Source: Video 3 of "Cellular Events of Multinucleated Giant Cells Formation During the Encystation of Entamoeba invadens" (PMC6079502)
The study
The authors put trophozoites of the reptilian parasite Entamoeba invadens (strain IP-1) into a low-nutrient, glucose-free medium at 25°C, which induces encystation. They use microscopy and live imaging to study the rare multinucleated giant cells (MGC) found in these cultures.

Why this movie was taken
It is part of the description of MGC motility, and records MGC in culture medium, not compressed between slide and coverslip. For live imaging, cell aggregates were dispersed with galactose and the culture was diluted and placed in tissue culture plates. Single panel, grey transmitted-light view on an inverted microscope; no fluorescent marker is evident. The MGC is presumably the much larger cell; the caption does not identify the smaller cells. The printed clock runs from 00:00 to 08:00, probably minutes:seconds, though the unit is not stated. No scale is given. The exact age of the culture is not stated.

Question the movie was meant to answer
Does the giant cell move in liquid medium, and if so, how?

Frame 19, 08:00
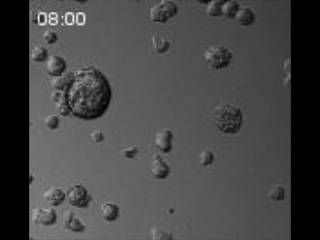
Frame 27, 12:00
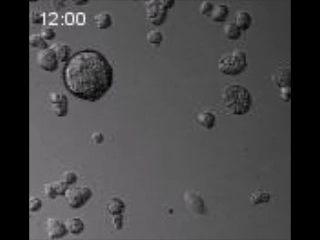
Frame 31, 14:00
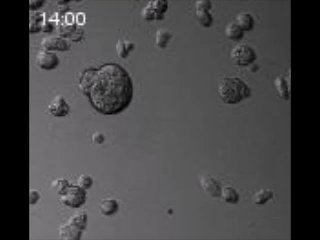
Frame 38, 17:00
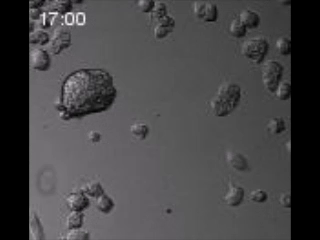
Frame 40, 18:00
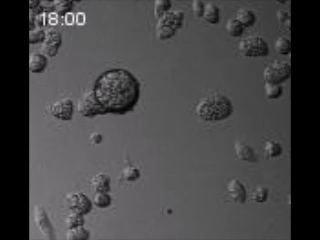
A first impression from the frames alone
Many mobile small bodies share one heading and similar speeds, which also matches part of the giant's net heading. The notes treat these travellers one at a time. Followed together by eye, many run on nearly parallel, straight paths in one direction at about half to three quarters of a giant diameter per minute. They include a ragged body and a two-lobed cell at 05:00-09:00, a small cell crossing almost the whole field at 12:00-19:00, another at 12:00-14:00, the granular cell that later touches the giant (42:00-47:00), and the club-shaped cell (44:00-48:00). Round and attached cells nearby stay put. The giant's net travel has a large component in this direction. The shared heading could be weak near-plate flow acting only on poorly adherent cells, or a shared chemical cue. Several travellers change shape, and one has a thread pointing back along its path at 18:00, so crawling or rolling on tethers under flow are both possible. A fixed cell excludes plate drift, but it does not exclude flow past loosely held cells. Identity between one-minute samples is inferred.

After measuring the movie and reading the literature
Loose cells and debris drift one way
In this one dish most fast-moving small bodies glide down the picture, and so do four bits that look like lifeless debris while two flattened crawling cells go another way, so a gentle current in the liquid is the likeliest cause, although no tracer test was made.

The first reader saw many small bodies travelling the same way in an open dish beside a multinucleated giant of Entamoeba invadens, and proposed weak flow past loosely held cells or a shared chemical cue. The shared heading is real for the fast movers. Of 79 fast automatically linked steps, 57 go down the image, 6 up and 16 sideways; random frame pairs do not reproduce this. By track the majority is smaller: 21 of 36 down, 3 up, 12 sideways. Slow bodies show no clear heading. All 11 named travellers go down, but they were chosen for being clear.

What moves them was not tested directly; that needs tracer beads. The best clue is four objects that look lifeless. A lacy clump crosses over half the field in two minutes and lodges; a dark dot slides for two minutes and sticks; a second particle and a faint fragment also go down. Their mean heading, 91 degrees, matches the travellers' 88. Debris does not sense chemicals, and the plate did not move, since a fixed cell shifted only 4-5 pixels in nearly an hour. Two flat cells, apparently true crawlers, went up and to the right through the same liquid. I infer weak flow near the plate, at about 80%.

Several measurements do not help this reading. A blind search for smaller specks leaned downward by only 1.9 standard deviations and is inconclusive. Larger bodies were not faster (rho 0.16, n=57), as simple shear might predict. Debris sometimes stepped sideways, and one particle slowed and turned sideways after 31 minutes. The giant hardly follows, though described as non-adherent. A tilted plate or active migration cannot be wholly excluded.

The giant's own steps are almost isotropic (R=0.12), with directness 0.23; its small drift is diagonal, about a twentieth of the travellers' speed. This fits the paper's random motility in medium (0.26). The first reader's link between the giant and the shared heading is therefore weak.

The source text read, Figure 3 and the supplement do not mention the drift. Movie S4, confined, shows no shared heading, but with few fast steps. In Dictyostelium, weakly adherent mutants move with imposed flow and wild-type cells do not, and active flow guidance is known. What remains is a caution: the speed of small loose cells in this movie should not be read as crawling. It is not new biology.

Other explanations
(1) Shared chemical cue or active migration as the main cause, ~8%. For: shape changes, straight paths, no size-speed relation. Against: 4 of 4 debris-like objects share the heading; 2 of 2 long-followed crawlers do not; the heading is present in the first third. (2) Rolling or settling down a tilted plate, ~8%. For: acts on debris too. Against: the faint fragment outruns the compact dot, the giant barely moves, no size-speed relation. (3) Active downstream crawling set by flow, ~3% as the main cause; a minor share in live cells is not excluded. (4) Stage drift or false links, ~1%: fixed cell and random-pair null speak against.

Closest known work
Nearest: PMC11592243 (opened at passages): under imposed flow, adhesion-defective phg2 Dictyostelium move mainly with the flow while wild type moves about equally up- and downstream; same contrast between loose and gripping cells, different organism, controlled flow. PMC3919814 (opened at passages): Dictyostelium orients actively with 4 Pa shear flow at ~2.5 um/min. PMC6079502 (source, opened): same movie, reports only the giant. PMC6562445 (opened at passages): recalls the E. invadens midwife chemotaxis claim and fails to find it in Dictyostelium; bears on rival 1. PMC8415421 (not opened, abstract only): shear-flow-induced Dictyostelium migration. What is left as new: only that this particular movie contains an unreported drift. Searches in checks found nothing on Entamoeba under flow.

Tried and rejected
A linking-free displacement map of all objects showed only a slight downward excess because cell spacing dominates. The automatic speck search was inconclusive, 1.9 SD. Size, height in the field and time did not predict speed among 57 downward steps (rho 0.16, 0.10, 0.09, all p>0.2). Shared drift of the giant: weak. Movie S4 control: low power. Clock: it rolls over, so 68 units rather than 8; if about 1 um per px (inferred), the giant's 9.8 px per unit is close to the paper's 9 um/min, which suits minutes.

